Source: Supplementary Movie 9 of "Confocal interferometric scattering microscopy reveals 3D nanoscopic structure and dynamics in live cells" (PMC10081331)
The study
The authors adapt a commercial confocal laser scanning microscope to record light scattered by cell structures together with light reflected from the cover glass. This gives label-free images, which they compare with fluorescence recorded at the same time.

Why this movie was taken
It is a close-up from the experiments on small particles near the edge of a living COS-7 cell (African green monkey kidney). The cell was transfected with clathrin fused to mCerulean3. Grey is the background-corrected C-iSCAT contrast (445 nm light), which has no molecular specificity and depends on an object's size, shape, refractive index and height. Cyan is clathrin-mCerulean3 fluorescence, marking clathrin-coated pits. The two are overlaid in a single panel. The focal plane was held by an active focus lock, at 37 °C. Images were taken continuously at 1 Hz; no clock is printed. Scale bar 1 µm according to the movie description (the matching figure panel gives 500 nm for its own bar).

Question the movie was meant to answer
How do the position and scattering contrast of individual clathrin-labelled particles behave over time?

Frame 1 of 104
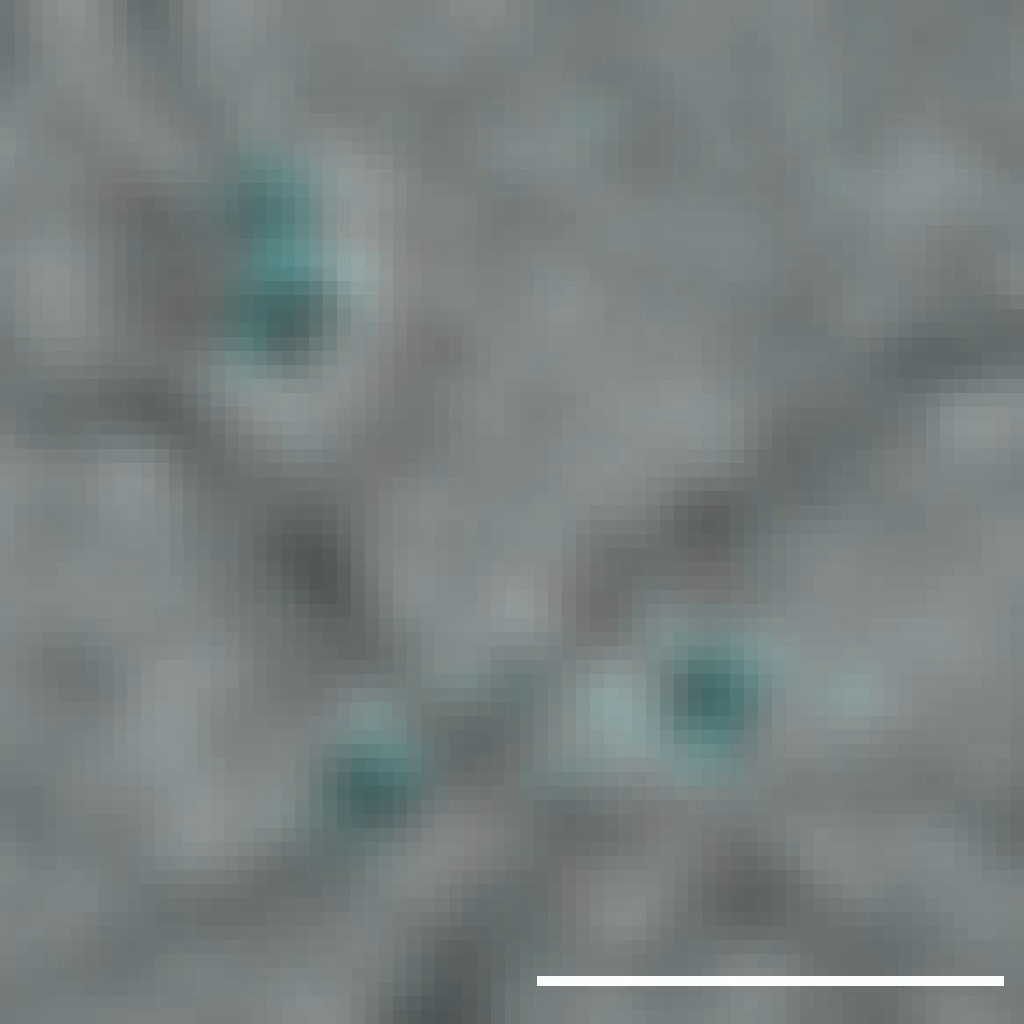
This is the thin margin of a COS-7 cell, where the plasma membrane facing the glass takes up receptors and their cargo by clathrin-mediated endocytosis. In other work, adaptors recruit clathrin triskelia from the cytosol, the lattice grows and curves the membrane into a pit, dynamin cuts the neck, and the coat is then shed; pits last about a minute on average, while flat plaques on the glass-facing membrane last several minutes (PMC2731173). The roughly 100 s recorded here could therefore cover much of one pit's life. Clathrin-mCerulean3 reports how much coat is present, while scattering senses the protein-and-membrane particle itself and, through interference with light reflected from the glass, its height. The experiment asks whether that contrast and the particle's position change as the coat does.

At the start, the cell already has assembled coats: two lie almost touching and two stand alone, each with clathrin signal over or beside a dark scattering spot. They are close to the diffraction limit, so a flat lattice, a deep pit and a just-released coated vesicle cannot be told apart. Dark, unlabelled strands run between them, probably cytoskeletal bundles or membrane tubules, and one coat sits beside a strand. Many other scatterers lack obvious clathrin, so contrast alone does not identify a pit.

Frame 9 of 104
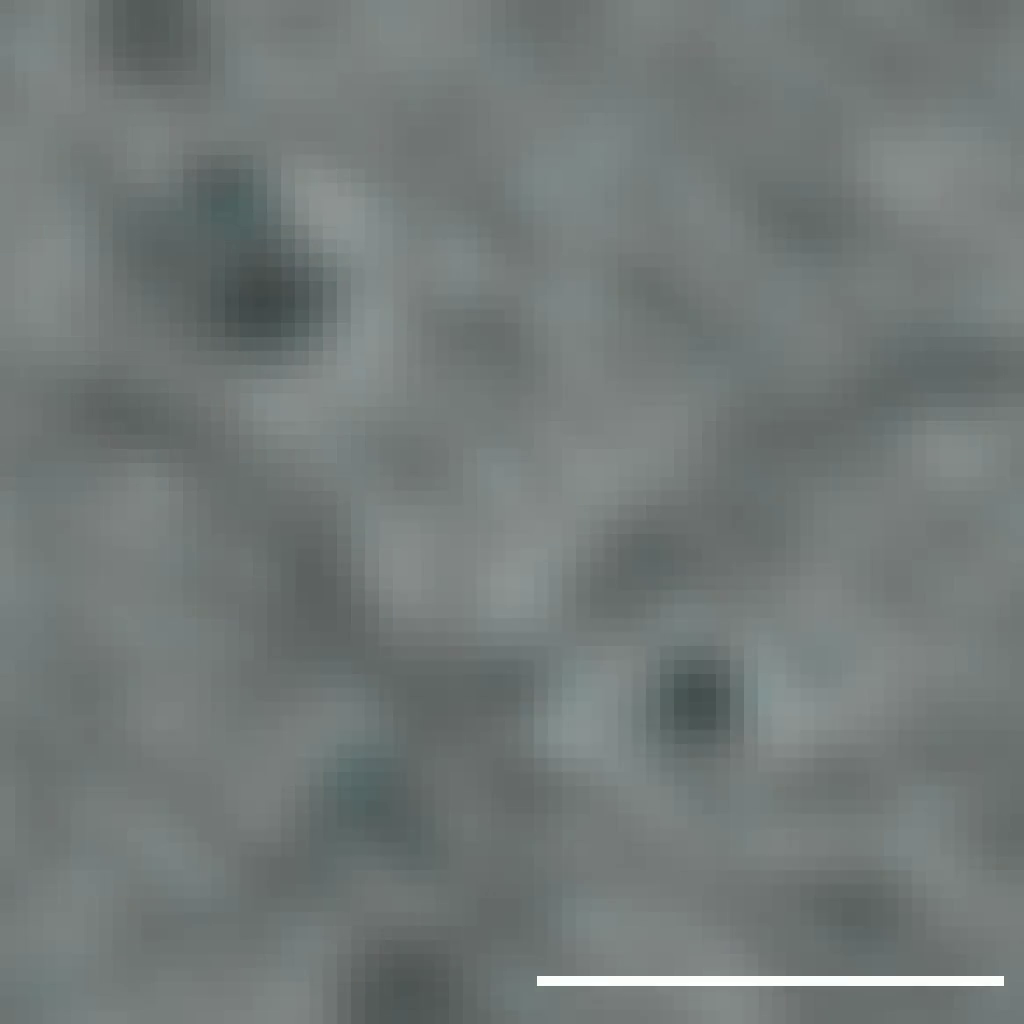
The particles outlast their visible clathrin signal: fluorescence falls at all four coats over frames 7 to 9, yet dark scattering spots remain at nearly the same places. Independent pits rarely uncoat in step, and in a wider clathrin recording from the same study coats across the whole field dim together once live scanning starts. Photobleaching, perhaps with a display change, is therefore far likelier than coat disassembly, and from here a missing clathrin signal says nothing about coat loss. The opening image is held for six frames, so about 99 s are recorded.

The isolated coat beside the long strand stays compact and dark within its bright surround, which fits a particle still tethered to the membrane, though a docked vesicle is possible. One member of the touching pair also remains strongly dark. The other isolated particle keeps faint clathrin signal while its scattering has become weaker and more diffuse. A small change in height, or a passing neighbour, could alter the interference without any loss of coat. The strands persist with modest changes in contrast, so the surrounding architecture is largely stable.

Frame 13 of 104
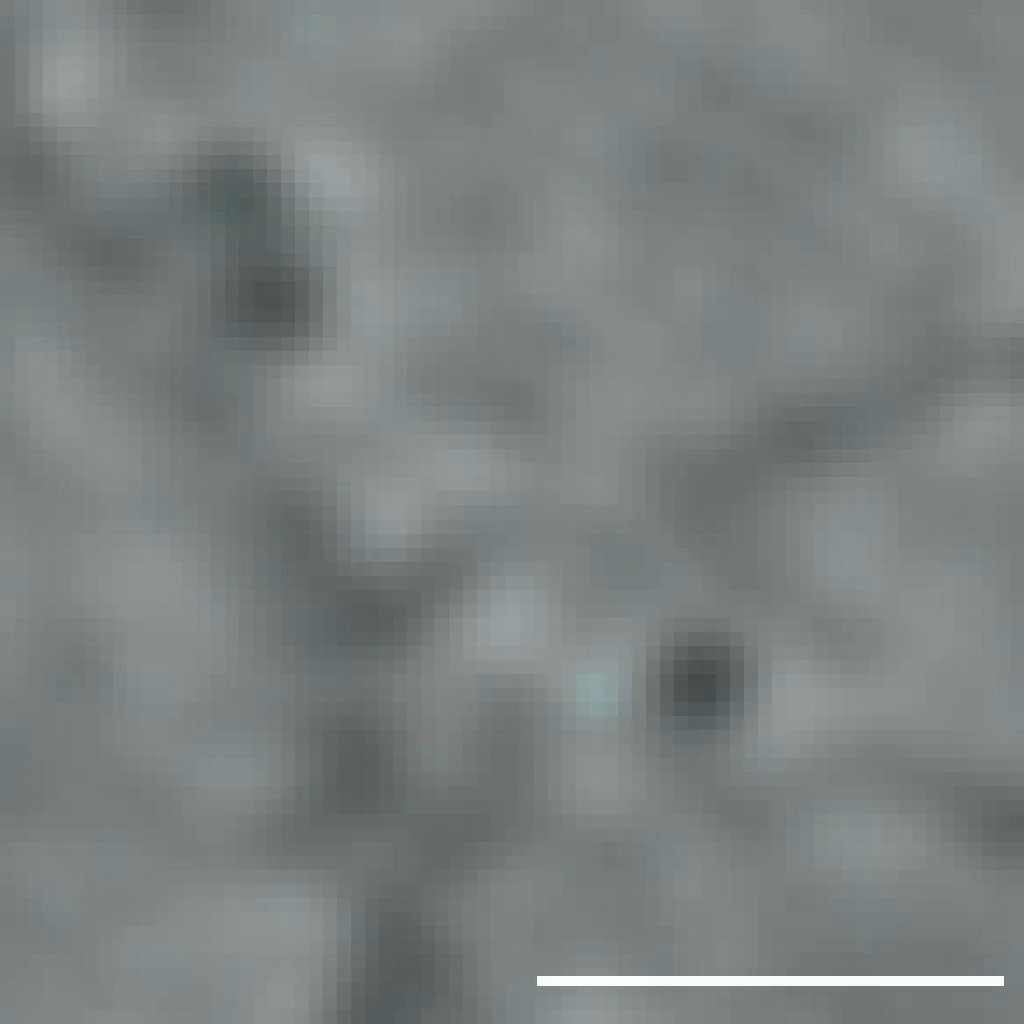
The clathrin-associated particles mostly hold their places while the cytoplasm around them remodels within seconds. The isolated particle beside the long strand barely moves and stays strongly dark, and the touching pair also persists, its upper member now a more distinct dark spot. Such confinement fits coats anchored to the plasma membrane, though clathrin signal is too near noise to tell whether they are still growing.

The other isolated particle, also labelled at the start, is the exception: it is compact and dark at frame 10 and gone a second later. By frame 13 only an elongated dark patch lies roughly 0.1 µm from its site, running into a strand, so it probably has not returned. Coat loss would rarely be so fast, so the vesicle or pit moving out of its height of strong contrast, or a structure passing above it, is more likely.

The strands shift and their meeting point is redrawn, so my earlier description of a largely stable architecture was too strong. Such mobility favours membrane tubules, possibly endoplasmic reticulum, over stiff actin bundles, but no label here confirms it.

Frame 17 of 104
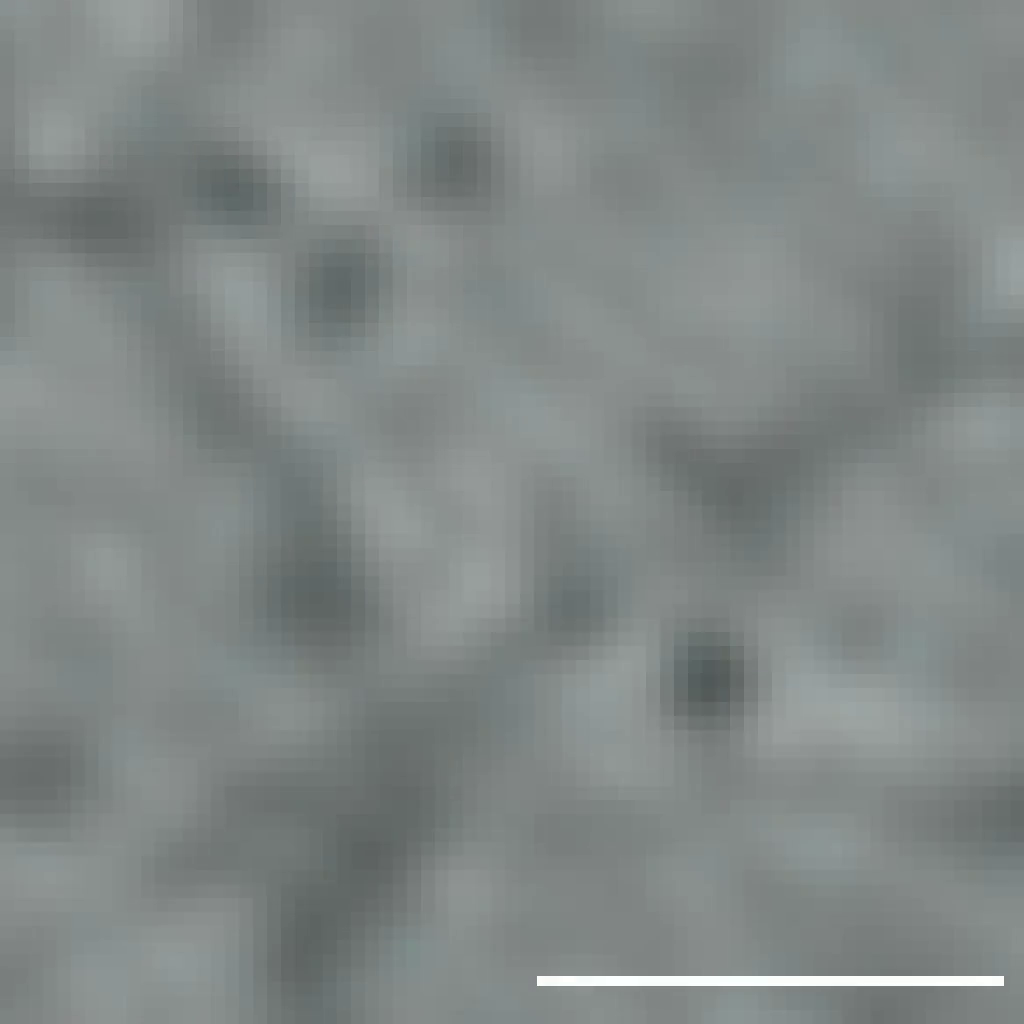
The touching pair has separated, so at least one of these particles is less tightly confined than my last note implied. The two stay in contact, at times blurring into a single arc, until the lower one appears roughly 0.1 µm farther from its partner within the final second, by the movie's stated scale. A coat still fixed to the membrane would not usually jump like that. A released vesicle or mobile neighbour could, but at 1 Hz one particle may also have faded as another arrived. A third compact scatterer appears nearby in the same second, too fast for coat assembly. It more likely moved in or changed height, and it has no clear clathrin signal.

The isolated particle beside the strand stays put and dark, a useful control against stage drift. Around it, strands briefly align into one continuous line and then break up again, which further supports mobile membrane tubules, though moving organelles crossing them could look similar.

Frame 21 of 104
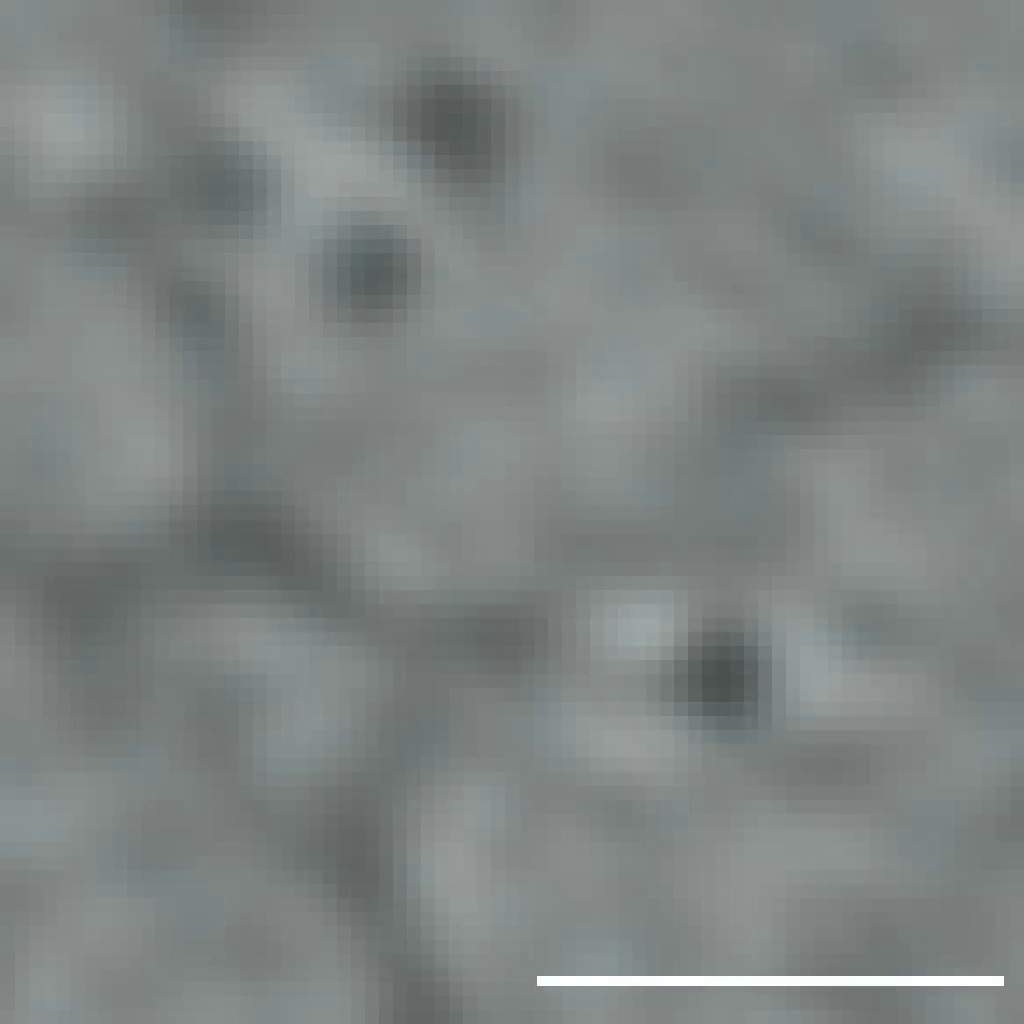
The lower member of the former pair now behaves like a loosely held particle. It creeps about 70 to 80 nm farther in four seconds, by the movie's stated scale, while its partner and the isolated particle stay almost in place. Its compact shape and continued drift favour one moving object over my alternative that one particle faded as another arrived. A released vesicle would fit, but so would a coat sliding with the membrane, and the clathrin signal is too weak to decide.

The third scatterer elongates, shifts by about 0.1 µm, partly returns and ends larger and darker. Without clear clathrin it is probably another vesicle or small organelle, moving or changing height.

The strands below rearrange faster than 1 Hz can follow. A diagonal strand is replaced by one sloping the other way, and branches then meet around open spaces. This polygon-like layout strengthens the case for endoplasmic reticulum, whose tubules form such junctions in other work.

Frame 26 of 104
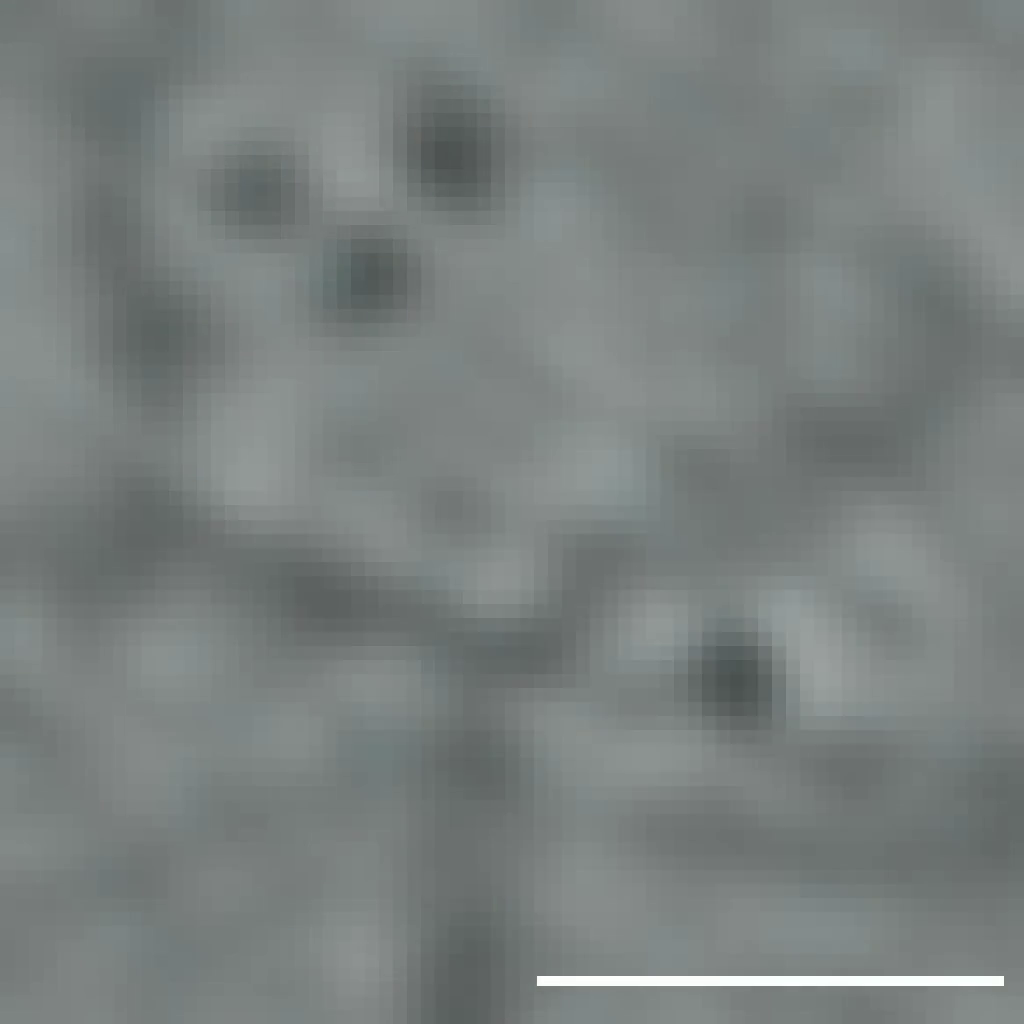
The lower member of the former pair has stopped creeping. It stays within about 15 nm of one place for five seconds, so a released vesicle drifting freely is now less likely than a particle that shifted and was caught again. A coat moved with the membrane, or a briefly tethered vesicle, would fit better. Its upper partner moves about 40 nm and becomes a rounder, darker spot, possibly as its height changes or a strand clears away. The third scatterer hops tens of nanometres back and forth without a clear net course, as if on a short tether. Clathrin signal remains near noise, so none of this can be tied to coat gain or loss.

Beside them, the strand network keeps its three-way junction but slides it by roughly 0.2 µm in the last three to four seconds, while one arm fades and reconnects. Endoplasmic reticulum junctions slide this way in other cells. The compact particles are not dragged along, so the two probably lie at different heights or are anchored separately.

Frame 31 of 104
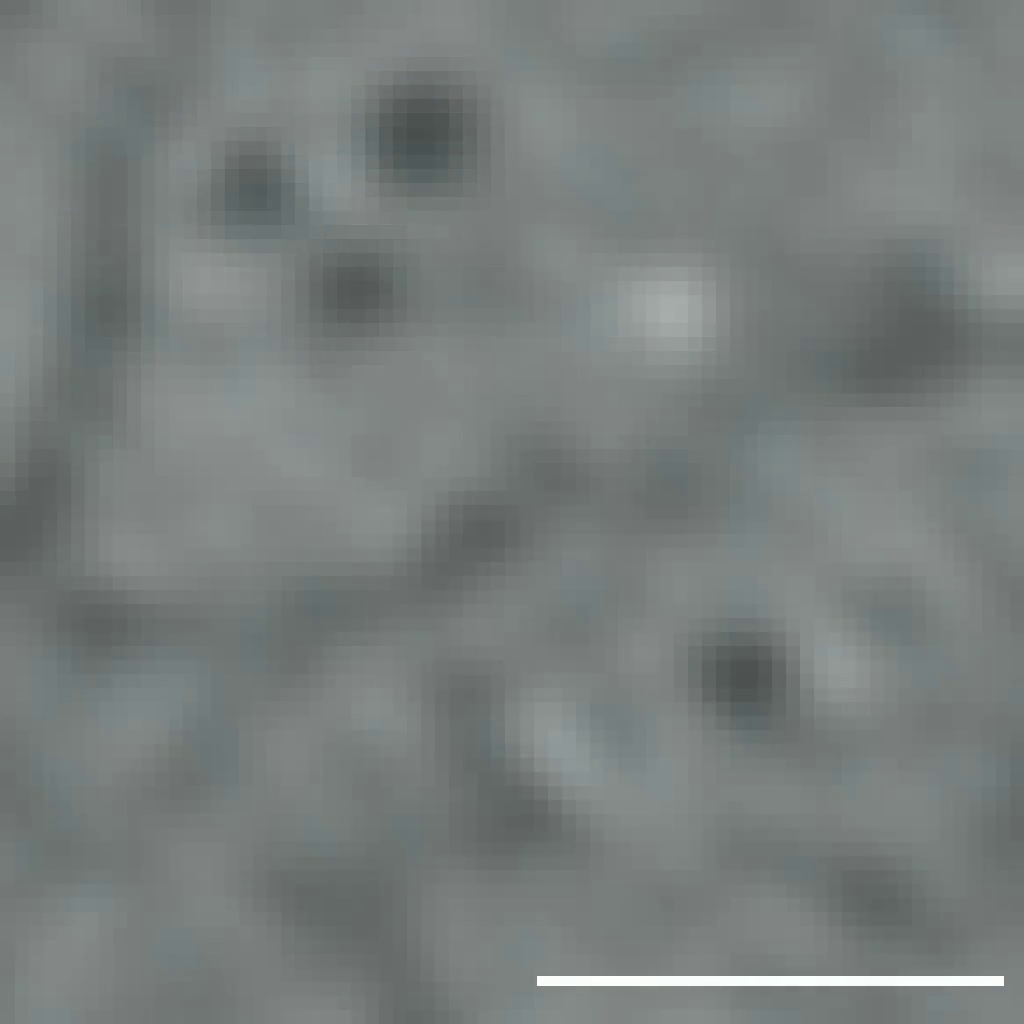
The membrane network now seems to undo one of its three-way junctions while the compact particles stay in view. The joined arms hold together for about four seconds. In the last second, two of them form one continuous strand, displaced roughly 0.2 µm toward the particle group, leaving the descending arm across a gap. In other cells, endoplasmic reticulum loses junctions when a tubule detaches or slides, but an arm rising out of interference contrast could look the same.

The third scatterer drifts about 70 nm, mostly within three seconds, then nearly stops, so its hopping can give a net course, perhaps on a loose tether. The lower member of the former pair also shifts about 40 nm, so its capture was looser than I suggested. Its upper partner and the isolated particle stay within tens of nanometres, arguing against stage drift.

A bright spot intensifies beyond the group over the last second or two, possibly a vesicle at a height that reverses its interference. Clathrin signal remains too weak to link any of these movements to coat gain or loss.

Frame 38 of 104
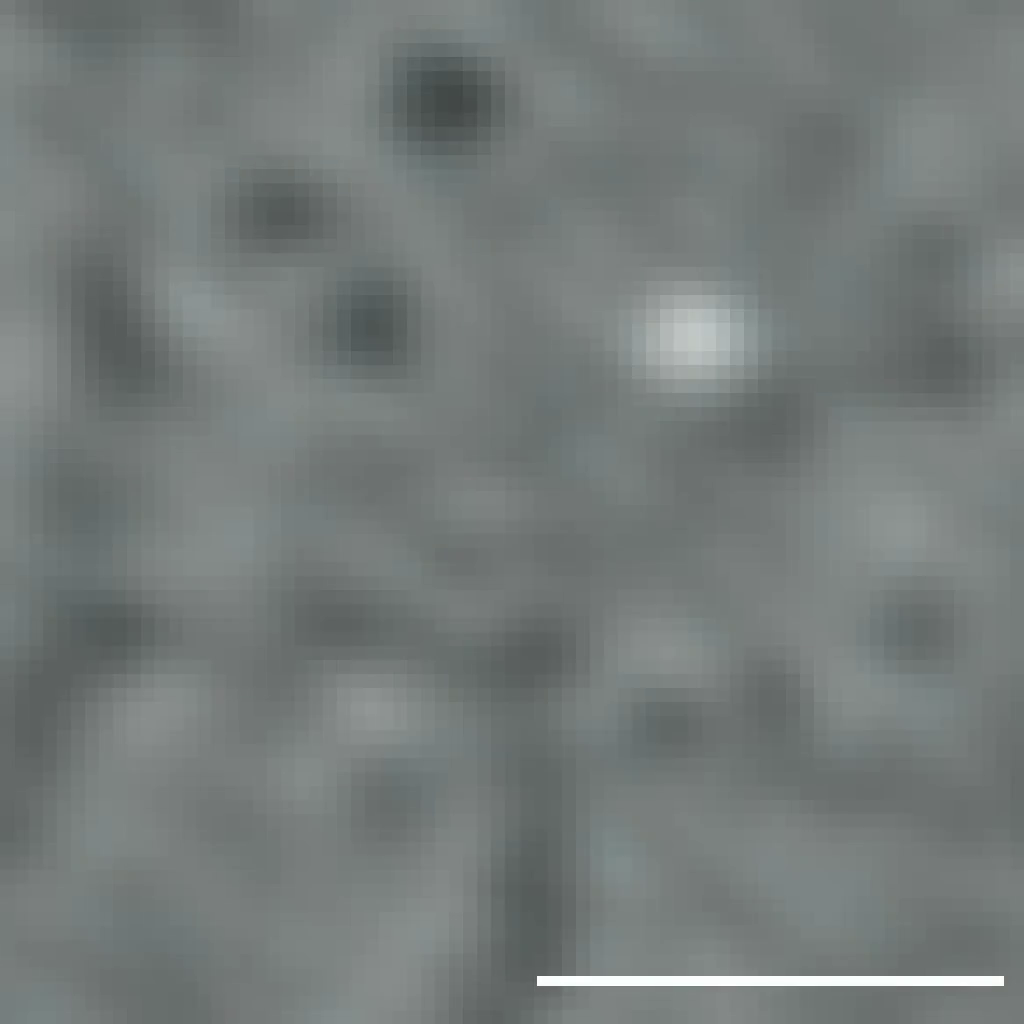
The membrane network re-forms the junction it seemed to lose, so the gap I described in the last note was temporary. The main strand slides back away from the particle group, and by frame 34, about three seconds after the gap opened, the descending arm meets it again and is joined at frame 38. A tubule detaching and re-fusing could do this, as in endoplasmic reticulum elsewhere, but so could an arm changing height.

The isolated particle, so far the darkest and steadiest, loses about half its contrast over frames 32 to 35 and leaves only a weak trace near its old site. Inward movement of a vesicle would fit; coat shedding could contribute, but clathrin is too near noise to show it. A new faint dark spot emerges about 0.25 µm away at frames 37 to 38, too weak so far to call a particle.

The former pair and the bright spot creep roughly 70 to 80 nm in a similar direction, so shared cortical movement or slight drift is now plausible. The third scatterer instead hops away from them, mostly in one second, showing independent motion. The bright spot strengthens while staying compact, favouring one persistent vesicle-like object whose height sets its contrast.

